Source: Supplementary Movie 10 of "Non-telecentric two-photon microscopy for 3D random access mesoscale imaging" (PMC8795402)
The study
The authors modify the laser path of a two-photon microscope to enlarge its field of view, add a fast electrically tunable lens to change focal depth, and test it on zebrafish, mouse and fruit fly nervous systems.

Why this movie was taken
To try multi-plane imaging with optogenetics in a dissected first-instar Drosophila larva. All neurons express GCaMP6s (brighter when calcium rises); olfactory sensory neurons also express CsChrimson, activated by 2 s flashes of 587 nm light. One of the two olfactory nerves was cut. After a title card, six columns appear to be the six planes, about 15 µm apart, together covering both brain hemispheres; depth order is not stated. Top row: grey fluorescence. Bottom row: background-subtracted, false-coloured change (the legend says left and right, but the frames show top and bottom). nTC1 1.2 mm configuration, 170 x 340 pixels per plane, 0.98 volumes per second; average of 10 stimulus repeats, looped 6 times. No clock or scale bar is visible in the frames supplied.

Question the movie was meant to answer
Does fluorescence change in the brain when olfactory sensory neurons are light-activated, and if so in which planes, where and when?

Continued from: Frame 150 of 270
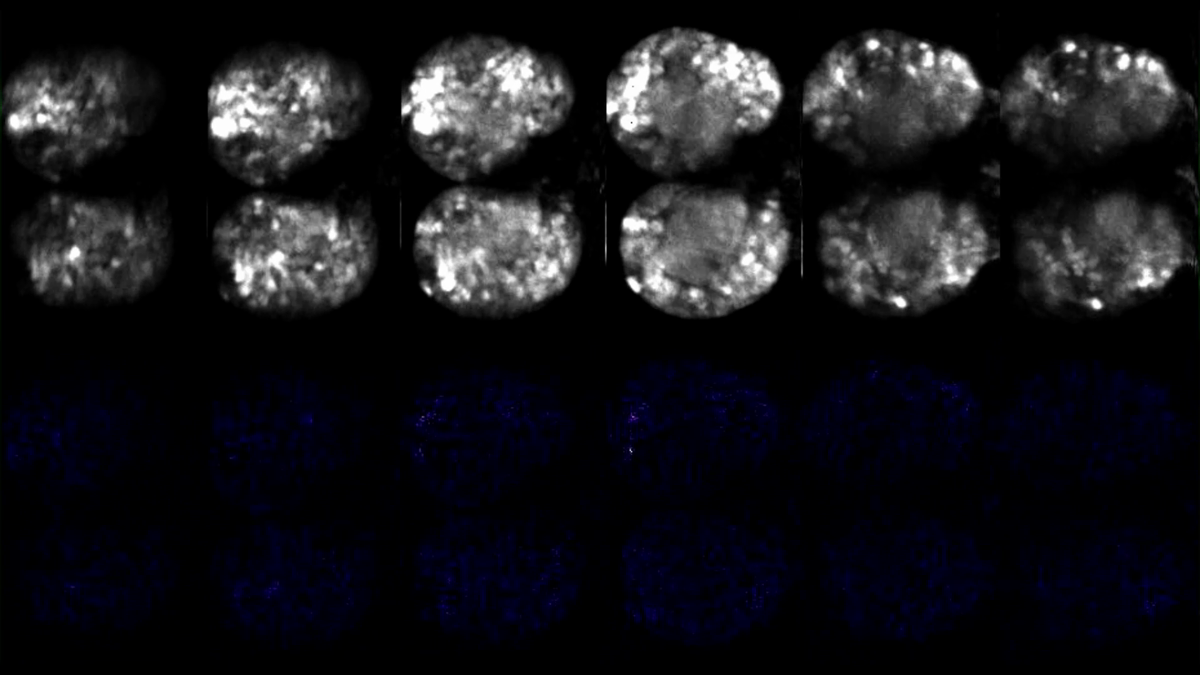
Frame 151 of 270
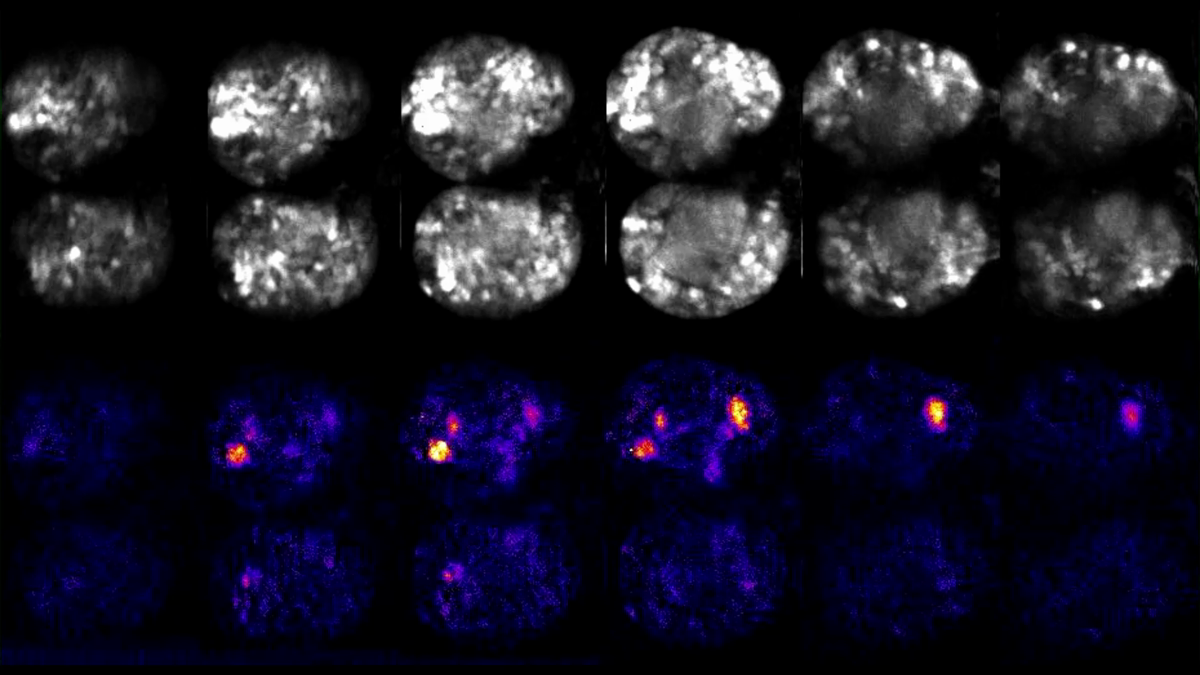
The olfactory pathway again shows strong calcium one frame after rest, and again this is a loop join. The same state opened the tissue sequence at frame 91 and returned at frame 121. The averaged trial therefore lasts 30 frames, holding 20 different volumes or about 20 s at the stated rate, and it begins once CsChrimson has already started driving the sensory neurons. The very first part of the rise from baseline is not shown, although the opening volume, well below peak in most planes, is followed by near-peak calcium in the next. Rising thus takes one to two volumes, whereas falling to half takes several.

The opening state is still informative. The antennal-lobe-like, calyx-like and lateral-horn-like foci are already active together, and a faint oblique signal runs from the lobe toward the midline in planes three and four, fitting crossing fibres or mushroom body lobes. In the weaker hemisphere, a faint antennal-lobe-like spot in plane four accompanies the calyx-like spot, so input need not bypass that lobe. Known crossing routes exist: one pair of larval uniglomerular projection neurons and several multiglomerular ones are bilateral (PMC4930330).

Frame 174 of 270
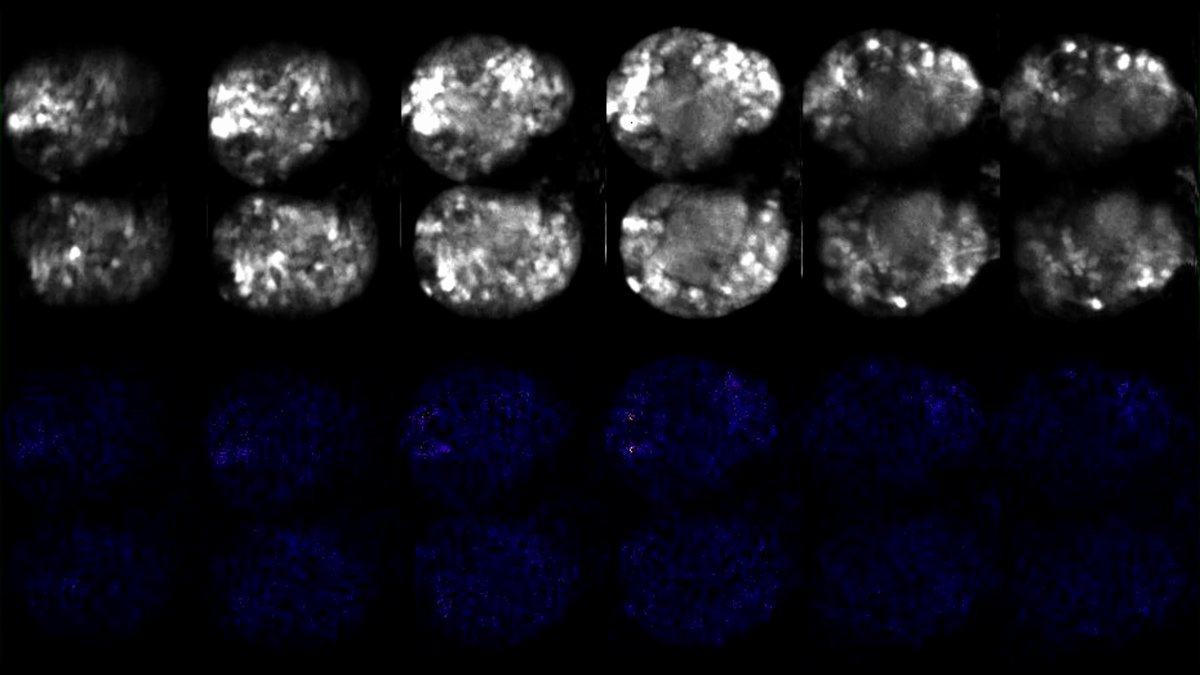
The olfactory pathway replays its peak and decline, and the peak gives a fuller view of its wiring. In plane four of the responding side, two thin arcs enclose a darker core between the calyx-like and antennal-lobe-like foci, while an elongated signal extends from the lobe toward the midline. One projection neuron tract would not form such a loop, so my earlier reading of the arcs was probably incomplete. One arc could be the medial antennal lobe tract, which carries most larval projection neuron axons, and the other the mushroom body peduncle, with Kenyon cells carrying activity to a medial lobe. The movie cannot say which is which, and a second tract or crossing fibres remain possible. No such loop is visible in the weaker hemisphere, which would suit Kenyon cells: in other larvae, one-sided odour drives them almost only on that side (PMC12889419, a preprint).

Within plane four the lobe outlasts the calyx-like focus by a little under a second at half-peak. Neither sequential imaging of depths nor saturation explains that lag, since it remains in unsaturated tissue. The weaker hemisphere peaks alongside and fades first even relative to its own peak, so its input may end earlier or its calcium may clear faster. By now only traces remain, in the lobe and calyx-like area.

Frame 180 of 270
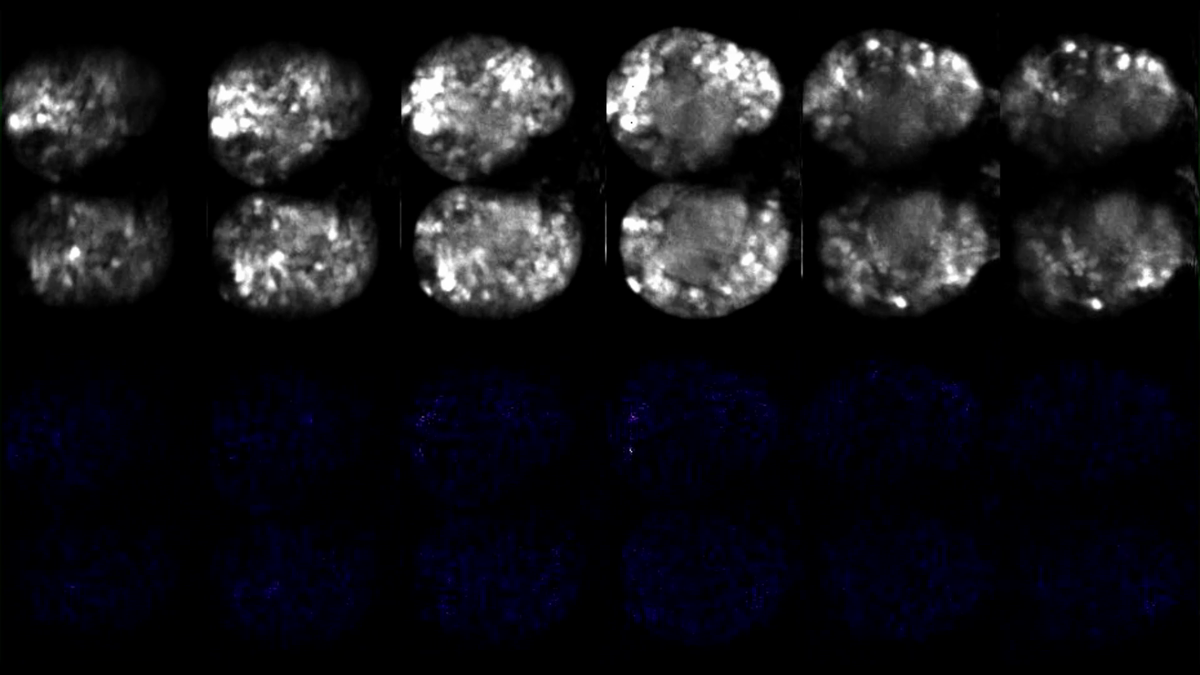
The olfactory pathway finishes its return to rest. On the responding side, the antennal-lobe-like focus fades in planes four to six and the calyx-like focus in planes two and three, from a few per cent above rest to flicker. Two of the seven frames are repeats, so four volume steps separate the ends, roughly 4 s at the stated rate. This fits calcium extrusion and GCaMP6s unbinding and needs no continued firing.

Diffuse signal across both hemispheres, including the weaker side, dims at the first step. The unsubtracted fluorescence shows no matching drop, only a continuing slow decline of a fraction of a per cent per volume, so the step comes from the baseline used for subtraction and not from a sudden brain-wide fall in calcium. The specks over bright cell bodies still persist, and no late response appears.

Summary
In the larval olfactory pathway, sensory neurons drive the antennal lobe, and projection neurons carry the signal to the mushroom body calyx and lateral horn. Here CsChrimson replaced odour, and pan-neuronal GCaMP6s reported the calcium that followed. After the title card, one averaged trial of 20 volumes, about 20 s, repeats every 30 frames from frame 91. The loops are identical, so they are replays, not independent responses.

Each loop opens with calcium already rising in one hemisphere: an antennal-lobe-like focus (planes four to six) and calyx-like and lateral-horn-like foci (planes two to four). They near their peak by the second volume, roughly doubling fluorescence in the brightest lobe and calyx planes, hold it for about four volumes, then fade with a time constant near 4 s as calcium is probably cleared and GCaMP6s unbinds. By frame 120 only flicker remains. The other hemisphere responds more weakly and fades sooner, so it is probably the cut side. The same foci appear in the unsubtracted fluorescence and the tissue moves by less than one pixel. The late step-like dimming in the subtracted row is a baseline effect.

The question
Partly answered. Fluorescence does rise when the olfactory neurons are driven, strongly in one hemisphere, mainly in planes two to six and more weakly in plane one. Frames 91, 121 and 151 show the rise in progress, frames 91–114 and the replays at 121–144 and 151–174 show peak and decline, and 120, 150 and 180 show rest. The compact, one-sided foci argue against light leak as the main cause and fit sensory drive through the intact nerve. The start of the rise is missing, and which side was cut is not marked. A stray band outside the tissue may report the flash: it fades just as calcium begins to fall. Regional identities are inferred from layout. The sequence from lobe to calyx at onset is too fast to resolve at 0.98 volumes per second, and differences between planes in the opening volume follow scan timing.

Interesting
First, two arcs in plane four enclose a darker core, and a signal runs from the lobe toward the midline. Activity may follow both a projection neuron tract and the mushroom body peduncle into a medial lobe, or a second tract or crossing fibres. Confidence is low to moderate; expressing GCaMP only in Kenyon cells or projection neurons would tell.

Second, the two sides differ about fivefold or more at the lobe but only about twofold at the calyx. Bilateral projection neurons are known in this larva (PMC4930330) and could supply the weaker calyx, although Kenyon cells respond almost only on the stimulated side in other larvae (PMC12889419, a preprint). Severed sensory terminals excited directly by light are another possible source. I am fairly sure of the response but not its source; cutting both nerves, lighting one side only, or blocking transmission would separate these. Flashing larvae without CsChrimson would test a visual contribution.

Third, within plane four the antennal-lobe-like focus stays above half-peak about 0.8 s longer than the calyx-like and lateral-horn-like foci, even in unsaturated tissue, though all reach background together. Downstream adaptation or inhibition is possible; an APL neuron in the larva returns inhibition to the calyx (PMC3988396). Confidence is moderate in the lag and low in its cause; faster imaging, then blocking GABA receptors, would test it.

